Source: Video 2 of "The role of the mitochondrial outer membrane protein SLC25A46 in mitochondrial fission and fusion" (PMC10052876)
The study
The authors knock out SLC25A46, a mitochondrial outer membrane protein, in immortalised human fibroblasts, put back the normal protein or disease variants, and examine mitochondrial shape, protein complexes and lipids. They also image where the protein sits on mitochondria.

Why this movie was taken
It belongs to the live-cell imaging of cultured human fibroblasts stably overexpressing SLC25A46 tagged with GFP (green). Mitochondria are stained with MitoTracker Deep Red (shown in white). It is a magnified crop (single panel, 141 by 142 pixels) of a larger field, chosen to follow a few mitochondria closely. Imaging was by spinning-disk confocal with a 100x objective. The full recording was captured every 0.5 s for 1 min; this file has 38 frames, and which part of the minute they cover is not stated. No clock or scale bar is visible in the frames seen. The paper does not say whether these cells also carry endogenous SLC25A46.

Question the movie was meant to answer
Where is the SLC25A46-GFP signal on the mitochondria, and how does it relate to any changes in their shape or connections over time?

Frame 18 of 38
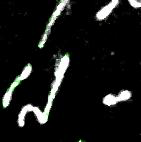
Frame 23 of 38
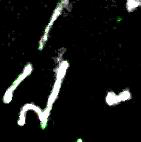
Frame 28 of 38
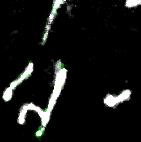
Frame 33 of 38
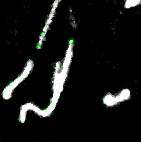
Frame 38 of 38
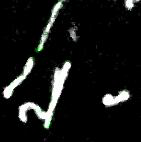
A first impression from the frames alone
SLC25A46-GFP enrichment switches ends around a reversal and first appears as the reversal starts. Seen: the upper end trails without an obvious cap in frames 13-17. An SLC25A46-GFP spot appears there in frames 28-29, while the lower tip is still extended as a GFP-rich bulb. The bulb draws back in frames 30-31, the upper end runs forward capped with GFP in frames 31-34, and the cap is gone in frame 35 when that end recoils. Inference: the cap may mark the end under motor pull or membrane tension, so it could reveal force before bulk movement. Alternatives are a thin end coming into focus, or matrix withdrawing from an end that always carries the protein.

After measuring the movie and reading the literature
Green tip spot on one stretching mitochondrion
In one mitochondrion a green SLC25A46 spot shows at the upper end while that end runs forward and stretches, and is gone when it recoils, but the spot near the other end is not exchanged for it and none of 49 similar reversals shows that the spot predicts movement.

The reader claimed that SLC25A46-GFP leaves one end of a sliding mitochondrion and appears at the other just as direction reverses, perhaps marking force. This is one reversal of one tubule.

Tests that could not be run come first: raw separate channels, a neutral outer-membrane marker, depth and other cells are not available. Cause is therefore untested.

What is seen: the upper end retracts until frames 28-29, advances to frames 33-34 and recoils. A green cap is present in frames 31-34 and absent in frame 35, in this crop and in Video 1, which shows the same event with less saturation.

What fails: the early onset is strong in the crop but absent, then weak, in Video 1, and lost at frame 30 in both. The cap is brightest when the end has stopped. The ends do not swap: the lower focus travels with the tubule, dims in frames 31-32 where the display leaves little room, and is bright again in frame 34 together with the upper cap. Fig 3C-i also keeps green near the lower bend.

I first thought the bright mitochondrial stain simply hid a permanent spot. My own test went against that. Synthetic spots placed at the upper end, or 2 px inside, would have been visible in frames 18-27; only one 4 px or deeper would be hidden. Frame 31 shows the cap before the stain inside has dimmed, and frame 27 shows dimming without a cap. The label therefore did change position or amount relative to the stain.

The favoured account is membrane drawn out past the matrix: green extends beyond the stain in frames 31-34, and such matrix-poor tubules are known under pulling force (PMC10998583). Tip thinning elsewhere raised green by more than 20 units in 50 of 156 episodes and lowered it in 9, though clipping contributes. True local gathering remains possible at about 30%.

The force idea is not supported: 1 of 49 retract-to-advance reversals gained a cap and 0 of 55 opposite ones lost one. Some results lean the other way: outward-moving tips are greener by 9.5 units, and by 21 at high speed, with wide intervals, yet the same 124 tips show a median change of zero. Channel lag was excluded with a positive control.

The paper reports foci at about 80% of tips, shows this event as fusion, and leaves the upper cap unmarked. What is new is one example of a cap coming and going with stretching.

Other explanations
Real local gathering of SLC25A46 at the drawn-out end, about 30%. For: a comparable focus at the end in frames 18-27 would have been visible; tips moving out carry somewhat more green than tips moving in, track-clustered difference +9.5 (95% 0.8-17.8; 261 and 305 tracks), +21 (3.4-39.5; 82 and 93 tracks) above 2 px per frame. Against: within the same 124 tips median change 0.0, mean +4.0 (SEM 1.8, p=0.03), 46% positive.
End entering focus, about 12%. For: faint out-of-focus neighbour beside it. Against: tubule body stays sharp. No z data, cannot be run.
Force read-out preceding movement, about 5%. For: spot at frames 28-29. Against: weak in Video 1, lost at frame 30; 1 of 49 reversals; lead-lag in Video 2 peaks with GFP 2 frames after movement (r 0.50), though it is one event.
Channel lag or compression, about 3%. Offset-velocity slope -0.01 to -0.02; injected half-frame lag 0.48. Both renderings agree in frames 31-34.

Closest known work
Nearest: PMC10052876 (opened): SLC25A46 foci at most tips, same event shown; timing against end movement not analysed. PMC10998583 (opened passages): tensile force draws thin tubules and 18.95% of spontaneous tubulations leave segments void of matrix, seen with outer-membrane Omp25; not SLC25A46. PMC7478960 (opened passages): KIF5B-driven thin tubules extend and retract, with nucleoids at their tips; not SLC25A46. PMC6764964 and PMC9725753 seen as abstracts only. Left as new: one example of a SLC25A46-GFP cap appearing and disappearing as an end stretches and recoils.

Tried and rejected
Rejected: end switching; channel lag with positive control; pure unmasking of an existing terminal focus (against my own first reading); a general reversal trigger (means flat at 64-73 and 57-63; post minus pre +5.5 SEM 2.9 and +0.7 SEM 2.7).
Mixed: velocity dependence. Pooled rho 0.016, within-track 0.03, paired median 0.0, but clustered advance-minus-retract is +9.5 overall and +21 at high speed. By MitoTracker class it is +4.6, +16.3 (1.5-30.4), +1.4, 0.0; only the 90-130 class excludes zero. Within-track green versus MitoTracker: median rho -0.17 over 360 tracks but only 50% negative.
Cannot be run: raw unmixed GFP, neutral outer-membrane marker, z position, several cells. Limits: one cell; automatic skeleton ends include false tips; the tracker missed the target end and its 8 px link radius undersamples such fast steps; clipped, lossy movies.

